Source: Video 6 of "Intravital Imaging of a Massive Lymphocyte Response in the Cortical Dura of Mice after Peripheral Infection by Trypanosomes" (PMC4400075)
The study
The authors infect mice by intraperitoneal injection with Trypanosoma brucei brucei, the parasite model for sleeping sickness, and use a two-photon microscope to film parasites and immune cells in the meninges and superficial brain of living, anaesthetised mice, through skull that has been thinned but not opened.

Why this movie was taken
It is part of the work to define which tissue layer the parasites occupy, using signals from structural elements as landmarks. Green: trypanosomes expressing GFP (the paper's standard strain is GVR35, usually in C57BL/6 mice; not restated for this movie). Blue: extracellular collagen, seen by its label-free second harmonic signal (colour taken from the paper's related images). Single field just below the skull, 27 days after infection, excitation 940 nm; trypanosomes were generally filmed in one nominal XY plane. Frame width 110 µm. The printed clock runs from 0 to 9.757 s over 41 frames, about 0.24 s apart.

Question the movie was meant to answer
Where are the trypanosomes relative to the collagen, and how, if at all, do they move there?

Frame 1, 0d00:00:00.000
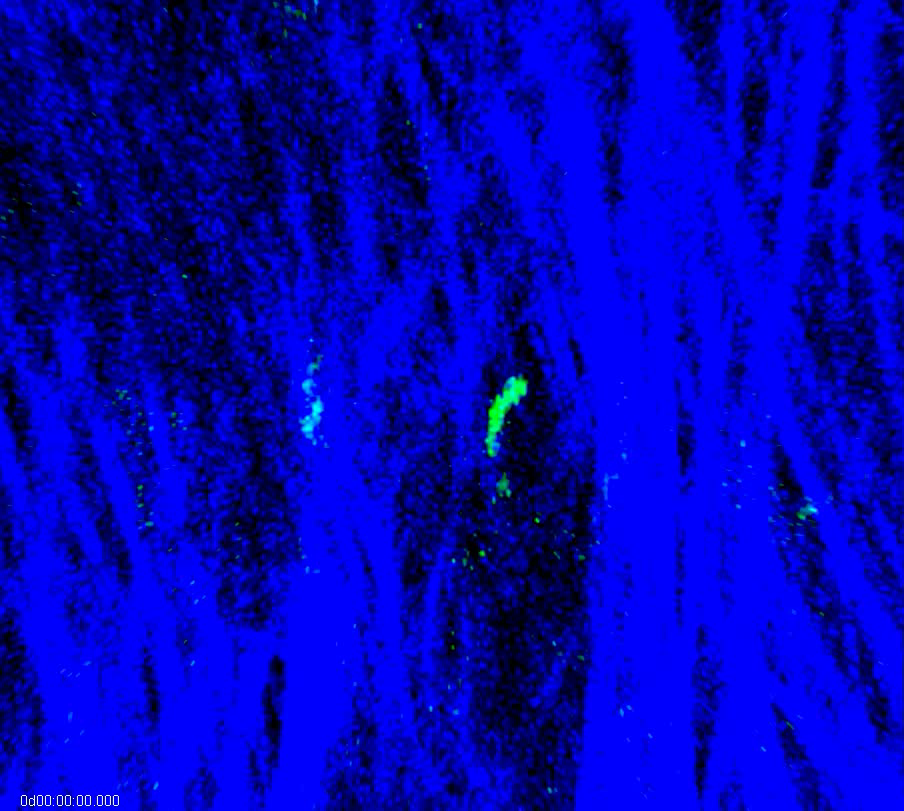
The mouse meninges here are a mat of fibrillar collagen just under the skull, with living trypanosomes among the fibres at day 27 of infection. Collagen's second harmonic signal shows thick, roughly parallel bundles that converge and split, leaving narrow, spindle-shaped gaps where the signal is weak. Such dense bundles are typical of the dura mater, which is probably the layer in view, whereas the pia and brain surface hold much less fibrillar collagen. The dark gaps need not be empty, since cells, fluid and vessels give no second harmonic.

T. brucei is known from other work to swim with a flagellum attached along its body, whose beat, usually running from tip to base, bends and rotates the whole cell. Fibres could block that swimming or give it something to push against, and the movie tests which.

At time zero one GFP-bright parasite lies curved in a gap beside a large bundle, and a second, fainter one overlaps the edge of another bundle. Each shows only about 10 µm, less than the 20 to 30 µm typical of the species, so parts probably lie outside the optical plane. Both run roughly along the fibres, which hints at guidance, but one frame cannot show movement or exclude a small vessel.

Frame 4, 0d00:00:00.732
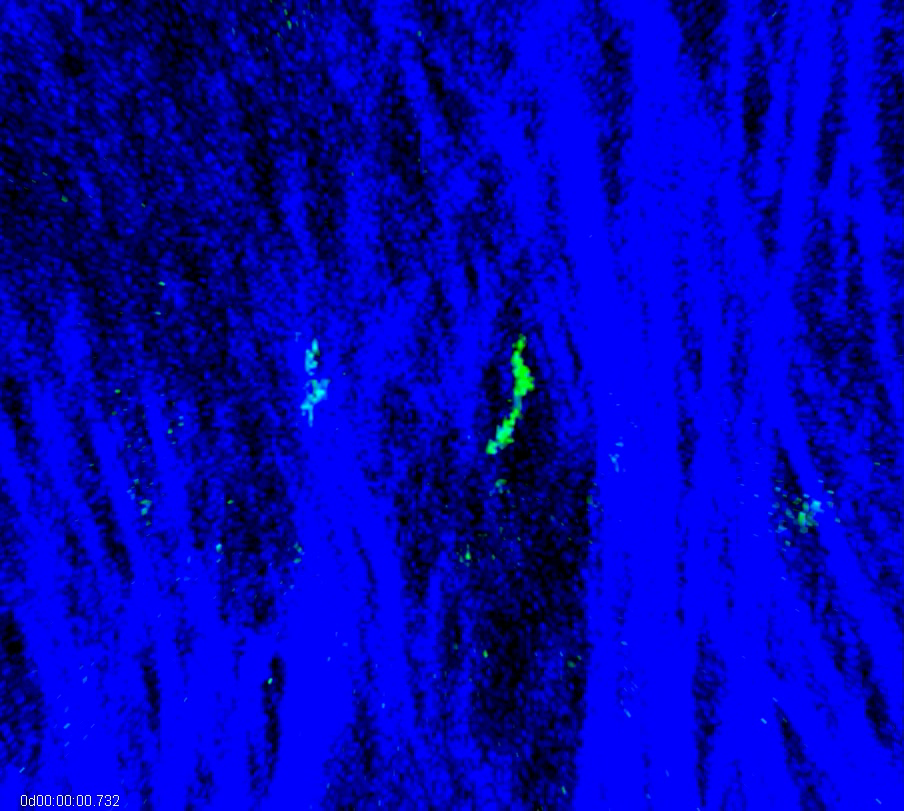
Both trypanosomes are alive and working their bodies hard, yet neither is travelling. The parasite in the gap goes from a simple curve to a tight hook, then a kinked zigzag, then a stretched, gently curved form, all within 0.73 s, while the collagen around it stays put, so the bending is its own and not tissue motion. One end remains near the same place as the rest swings and extends along the gap, which suggests, without proving, that this end is held or wedged. About 15 µm is now visible, supporting the idea that part of the cell had been out of plane.

The fainter parasite also kinks and straightens against its bundle with little net shift. Flagellar beating probably drives both, but in other work it runs at many beats per second, so frames 0.24 s apart cannot follow single waves. Neither cell is swept away, which argues against a fast-flowing vessel.

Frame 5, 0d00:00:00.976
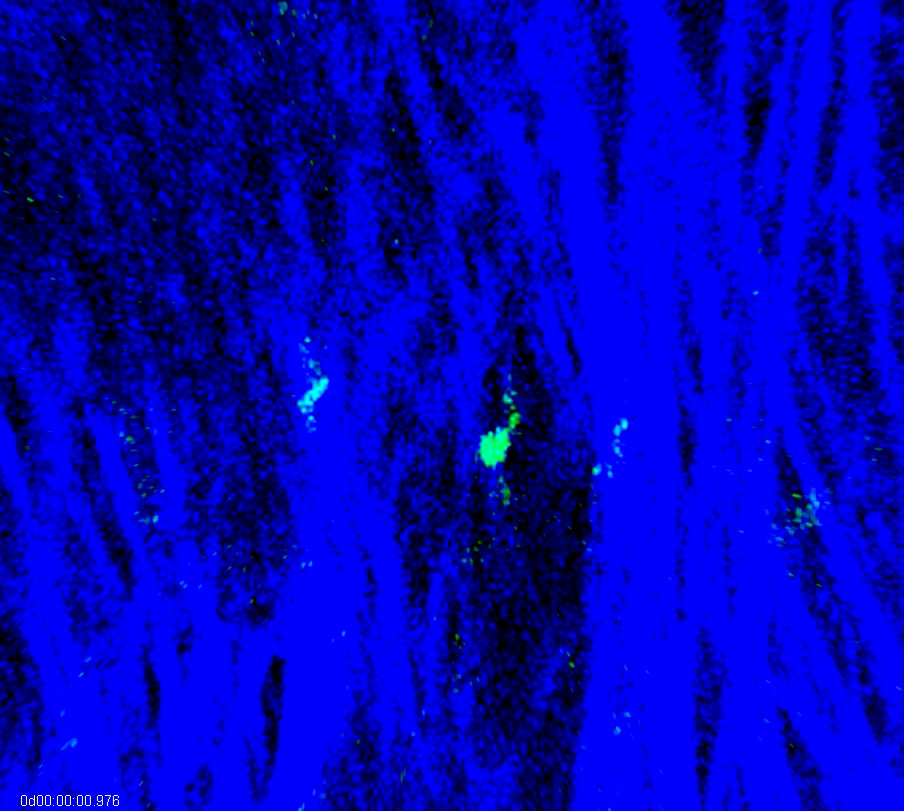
The parasite in the gap has drawn up or tipped over: within a quarter of a second its roughly 15 µm stretched body gives way to a compact GFP-bright mass about 4 µm across, sitting where its lower end was. Only a faint, broken trail remains along the stretch it had occupied. Either the cell has folded on itself, or it has turned so that much of its length points through the optical plane; one plane cannot separate these. Both fit a flagellum bending and rotating a flexible body. The centre of its signal shifts about 5 µm along the gap, but it stays within the cell's previous outline, so this is a posture change and not yet travel.

The fainter parasite re-forms as a short oblique segment against the same bundle edge, still in place. A weak GFP signal strengthens at the edge of the large bundle across the gap, possibly a third trypanosome partly entering the plane.

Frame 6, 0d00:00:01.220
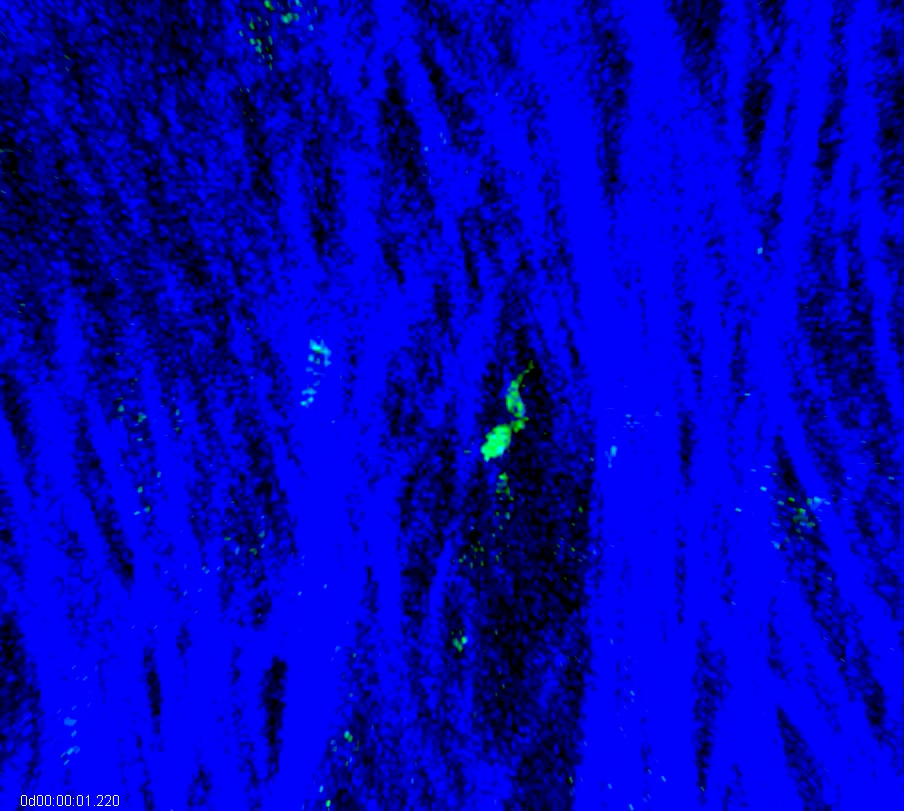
The parasite in the gap shows its length again, but it may not have moved to do so. Its compact mass gains a kinked, tapering extension and about 13 µm of cell is visible. The collagen pattern changes across the whole field at this instant, so the optical plane has probably jumped to a slightly different depth and may simply reveal a part of the body that lay above or below it. That would favour a cell tipped through the plane in the last frame, although real unfolding within 0.24 s is also possible. The thick part moves less than 1 µm, which suggests that the thick end is held or simply lags as the rest bends. In T. brucei the thin end is usually the anterior, carrying the flagellar tip, so this cell is probably pointing that tip along the fibres, though the frames do not resolve the flagellum. It is still not travelling.

The fainter parasite loses its bright middle and shows two weak ends about 7 µm apart on the same bundle, and the possible third trypanosome at the large bundle fades to specks. The depth change could explain both, so neither the apparent arching of the one nor the fading of the other says much about what these cells did.

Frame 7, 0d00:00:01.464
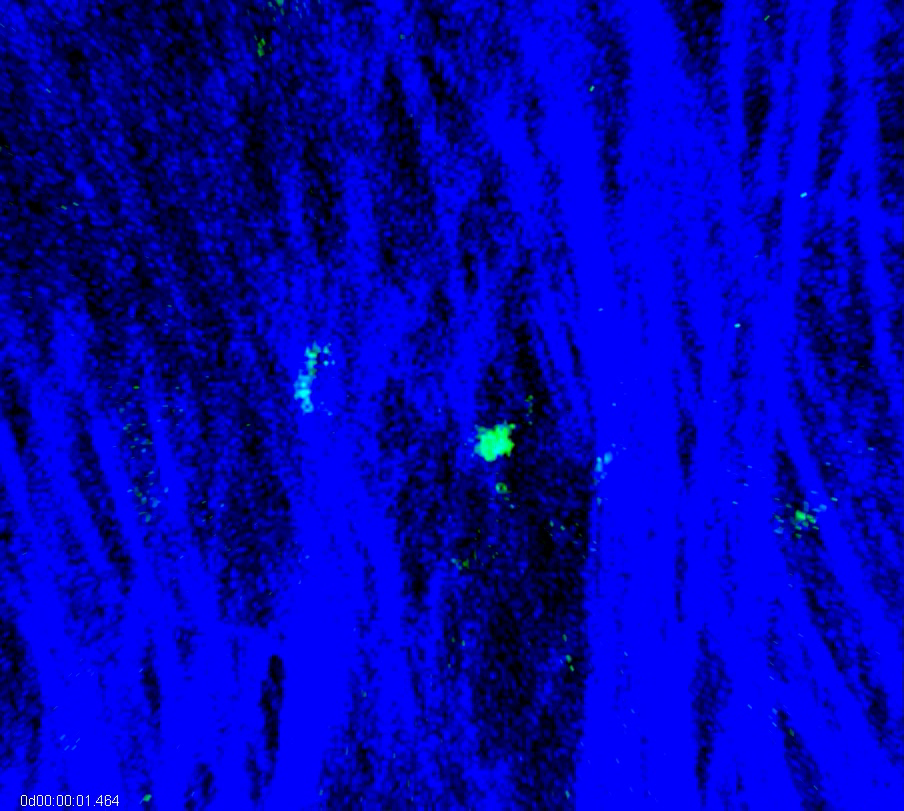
The trypanosome in the gap is compact again, around a nearly fixed point. Its thin extension disappears, leaving a GFP-bright mass about 5 µm across, within about 1 µm of where the thick end sat in the last two frames. The collagen pattern returns to its earlier state at the same time, so the plane is probably back at its usual depth and the extension may still be there, out of view. What is firm is that the thick end, probably the posterior, has stayed put for half a second while the rest of the body changes its bends or depth, as if it were held or wedged. No beat rate can be read from this, because faster cycles would be missed.

The fainter parasite regains its midbody, forming a nearly continuous 8 µm segment between ends that have hardly shifted. Because it recovers together with the collagen pattern, the depth change explains its brief gap better than arching does. Weak GFP returns beside the large bundle, keeping a third parasite possible but unproven. Neither clear parasite is progressing along the fibres.

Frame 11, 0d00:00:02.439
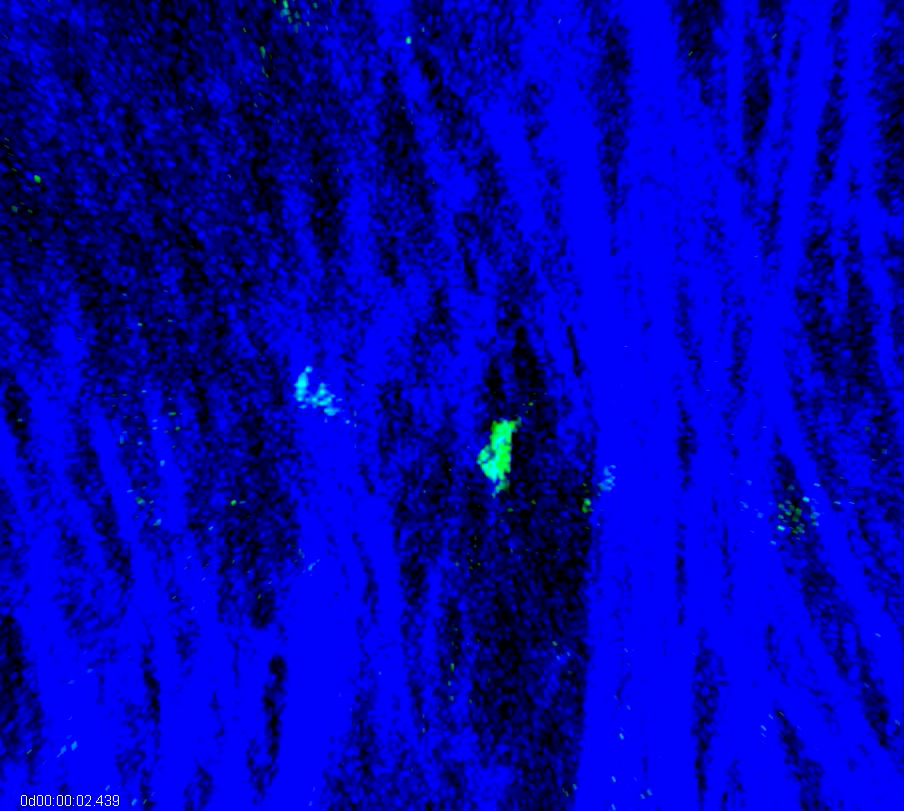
Both clear trypanosomes keep reshaping vigorously for another second without leaving their places. The gap parasite stays balled for about a quarter second, then lengthens, sends a thin extension along the gap at 2.2 s, and shortens to a thicker body about 9 µm long. Its thick part shifts by only 1 to 2 µm through this sequence, again consistent with a held or wedged posterior end, though a cell whose beating yields little net thrust would look similar.

The fainter parasite curls from a segment along its bundle into an open loop by about 1.95 s, clumps, then reopens as a bent segment slanting across the fibres. The surrounding bundles barely move, so the body itself is bending. This orientation weakens my earlier hint that fibres align it.

The weak GFP sites behave differently from one another. The signal beside the large bundle changes shape and slides several micrometres along the edge, as a parasite mostly out of plane would. A patch in a gap beyond that bundle, and another just behind the gap parasite, flicker but have not moved since the start, which fits stationary autofluorescent material or a resident cell better than a swimming trypanosome.

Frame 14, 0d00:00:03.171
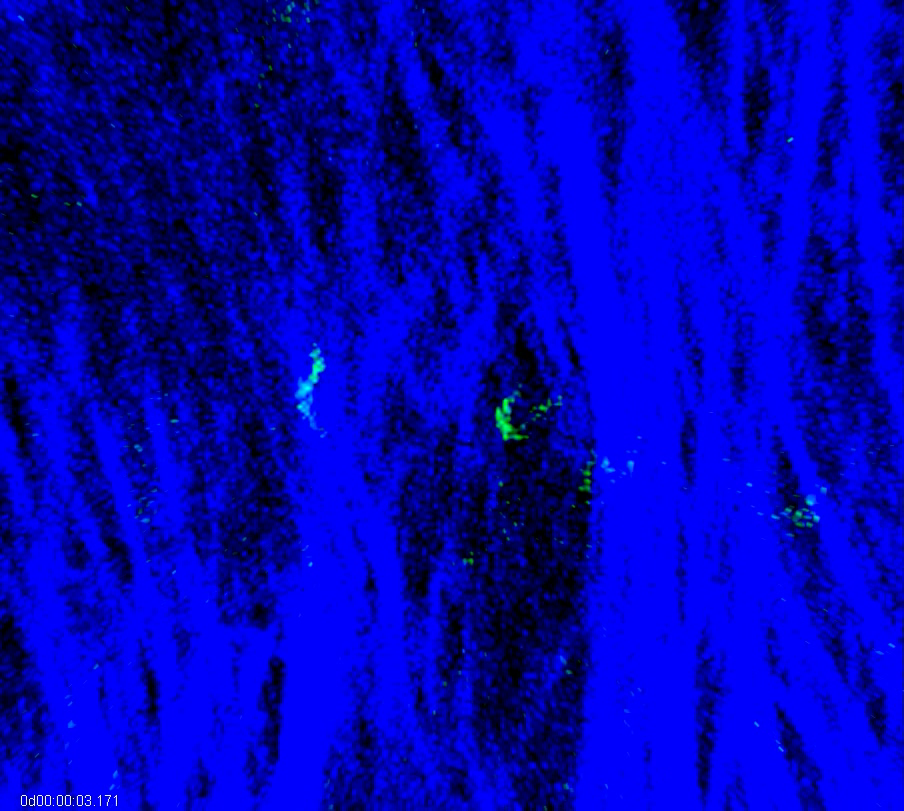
The trypanosomes still bend vigorously in place, but the gap parasite no longer looks fixed at its thick end. It thins into an S-shaped body at 2.68 s, then curls into a dim crescent whose broken extension reaches across the gap toward the large bundle. Its bright lower end retreats about 5 to 6 µm along the gap over 0.73 s while the collagen holds still. This weakens my earlier suggestion of a firmly held posterior. The cell may have slipped forward, or its rear may have tilted out of plane, as its overall dimming suggests, so this is not yet proven travel. The faint patch behind it was there before the end withdrew and has nearly vanished now, so it is no sign of a rear left behind.

The fainter parasite keeps its V shape, bunches up, then unfolds to about 11 µm along its bundle. Its return to the fibre direction shows that alignment is one passing posture, perhaps favoured by the fibres but not imposed.

The weak signal beside the large bundle spreads onto the bundle itself, while the patch in the gap beyond it stays put. Both remain unidentified.

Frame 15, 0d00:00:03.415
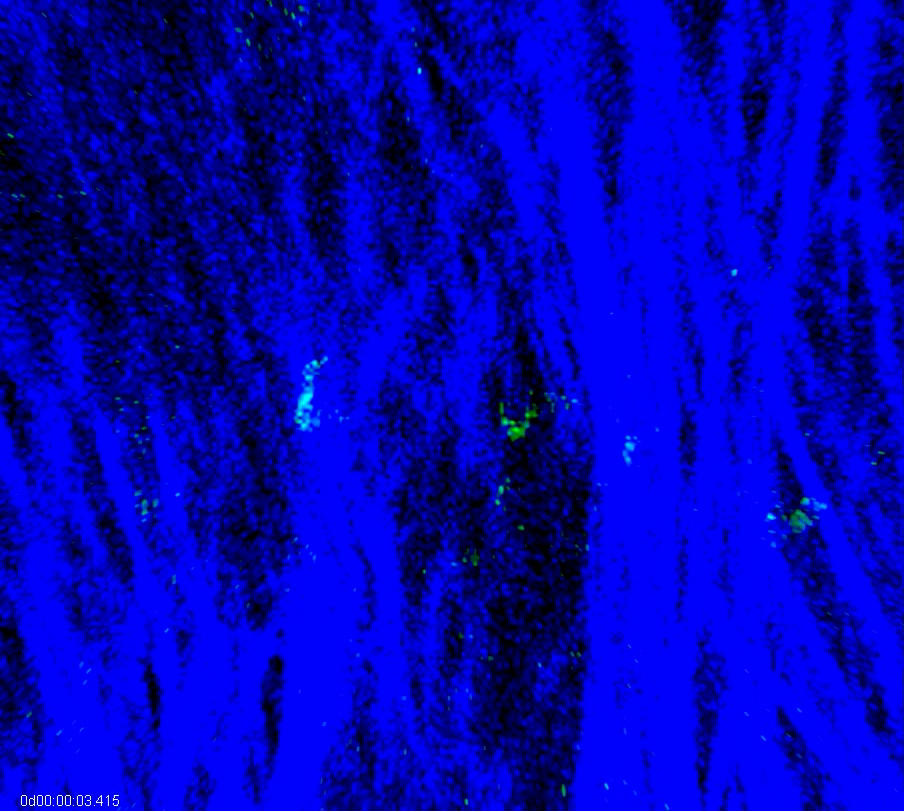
Both clear trypanosomes go on bending without progressing, and the gap parasite's apparent slip along the gap does not continue. Its dim crescent becomes a small cup with two short arms and a broken extension still reaching toward the large bundle, while its bright lower end stays within about 1 µm of its last position. The faint GFP about 8 µm back along the gap is the stationary patch seen since the start, so it is probably not a trailing part of this cell. The dimness still suggests that some of the body lies out of plane.

The fainter parasite remains about 9 to 10 µm long against its bundle. Its brightest stretch passes from one half to the other as its zigzag becomes a single bend. Probably the flagellar beat is rocking the two halves in and out of plane.

GFP disappears from the edge of the large bundle but persists as a short streak over the bundle itself. This mildly favours a moving third parasite, without proving it.

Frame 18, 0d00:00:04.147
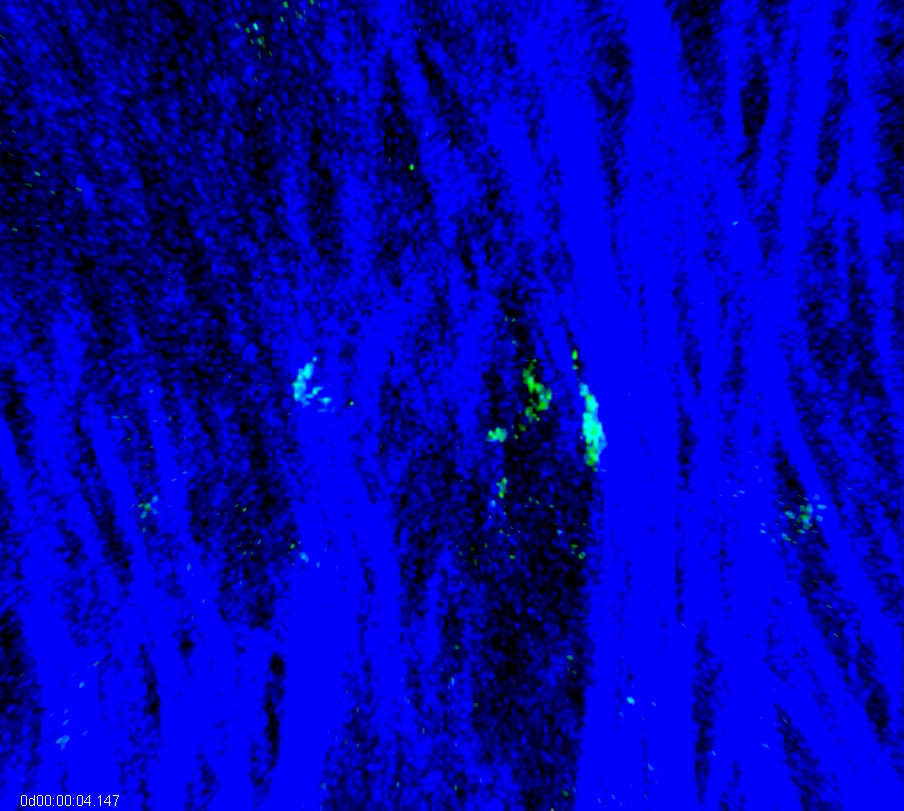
A third trypanosome is now clear, lying along the edge of the large collagen bundle. GFP is weak there at 3.66 s, becomes bright and about 10 µm long by 3.90 s, then holds its place. Because it brightens where it lies, the cell probably rolled or tilted into the optical plane, though a short swim in from above or below would look similar. The streak over the bundle vanishes as this cell appears, so both may be one parasite. The "extension" I gave the gap parasite toward this bundle may have belonged to this cell instead.

The gap parasite stretches, then arches into a hook, and its bright part shifts about 5 µm along the gap and toward the bundle. A thin arm still reaches back, and its end has stayed within about 1 µm of the same place since 3.17 s, so the front half is extending from a rear that has not left. The separate patch further back is the stationary one and probably not part of this cell.

The fainter parasite curls into a C, then opens into a short V at the same site. Collagen stays steady, so all this is movement of the parasites themselves.

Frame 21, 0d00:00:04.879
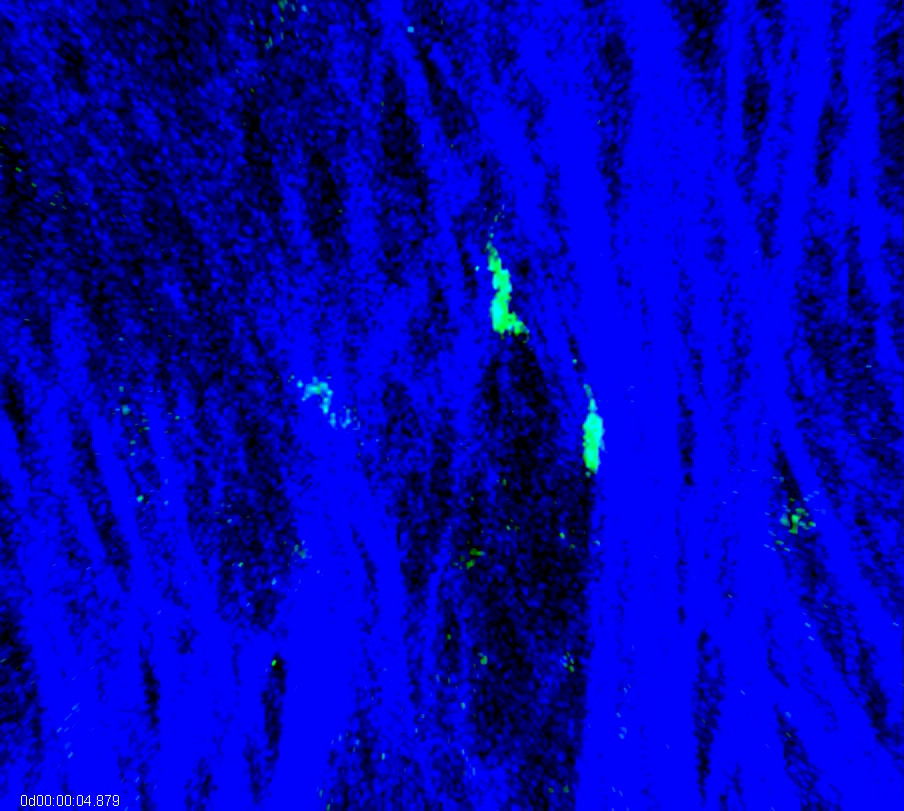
The parasite in the gap is now travelling, not just changing posture. In 0.73 s its leading end and the end of its trailing arm each advance about 13 µm along the gap, carrying the roughly 11 µm visible body into the narrowing throat where the bundles converge. That is about 18 µm/s, close to the top speed of about 20 µm/s reported for T. brucei in culture (PMC3499580). The tapered end leads, probably the anterior with its flagellar tip. The front gains most before 4.64 s, while the rear gains about half its distance in the last quarter second, finally leaving the place where it had stayed.

Collagen holds still, and the stationary patch is now about 19 µm behind, which confirms that it was never this cell's rear. The fibres probably channel the swimmer, though flow along a small vessel is not excluded.

The third trypanosome lengthens and shortens against the large bundle with its lower end nearly fixed, and the fainter one goes from V to zigzag in place. Travel is therefore individual, which argues against a shared current or tissue drift.

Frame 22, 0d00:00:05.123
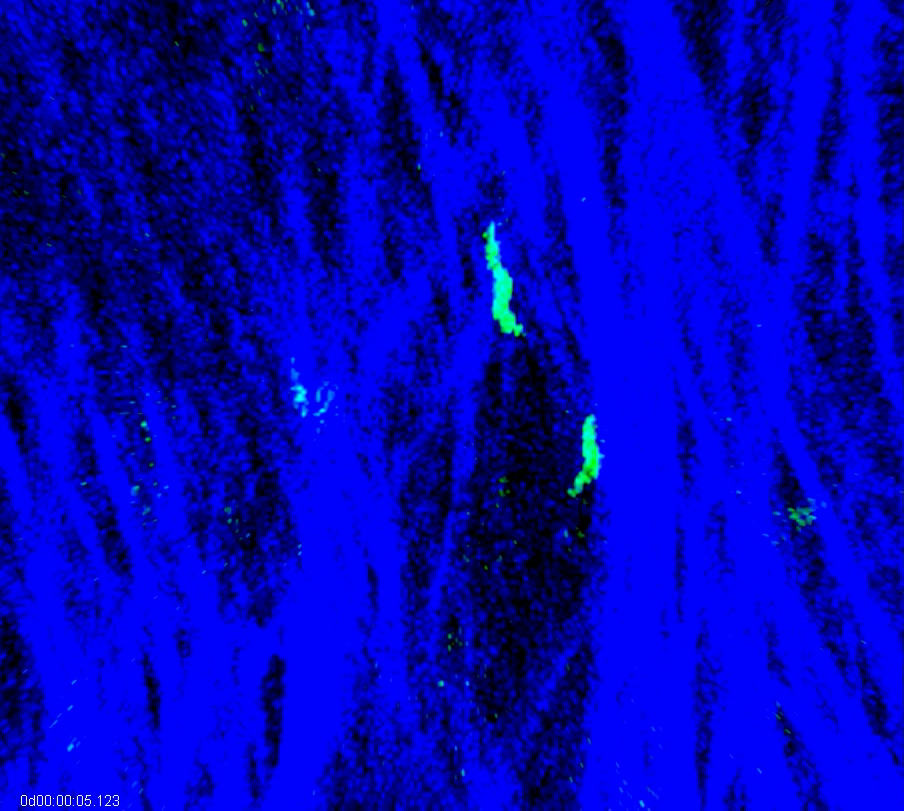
The gap parasite's run has paused at the throat where the bundles converge. Its rear stays within about 1 µm of its last position while its tapered front reaches about 2 µm further, lengthening the visible body from 11 to about 13 µm. Some of that gain is probably straightening or coming into view, since faint GFP already lay ahead of the front. Travel at its earlier pace would have carried the whole cell more than 4 µm, so this swimmer moves in bursts; the narrowing may be slowing it, or its beat may briefly yield little thrust.

The third trypanosome shifts about 3 µm along the large bundle in the opposite direction, its lower end curving into the gap, so that end is not fixed as I suggested. Slippage or tilting could explain this, but the opposed shifts again argue against one shared current.

The fainter parasite goes from zigzag to two short arms about 3 µm apart, probably a loop whose middle is out of plane. The collagen pattern changes across the field, much as at 1.22 s, so a brief depth change may be hiding that middle.

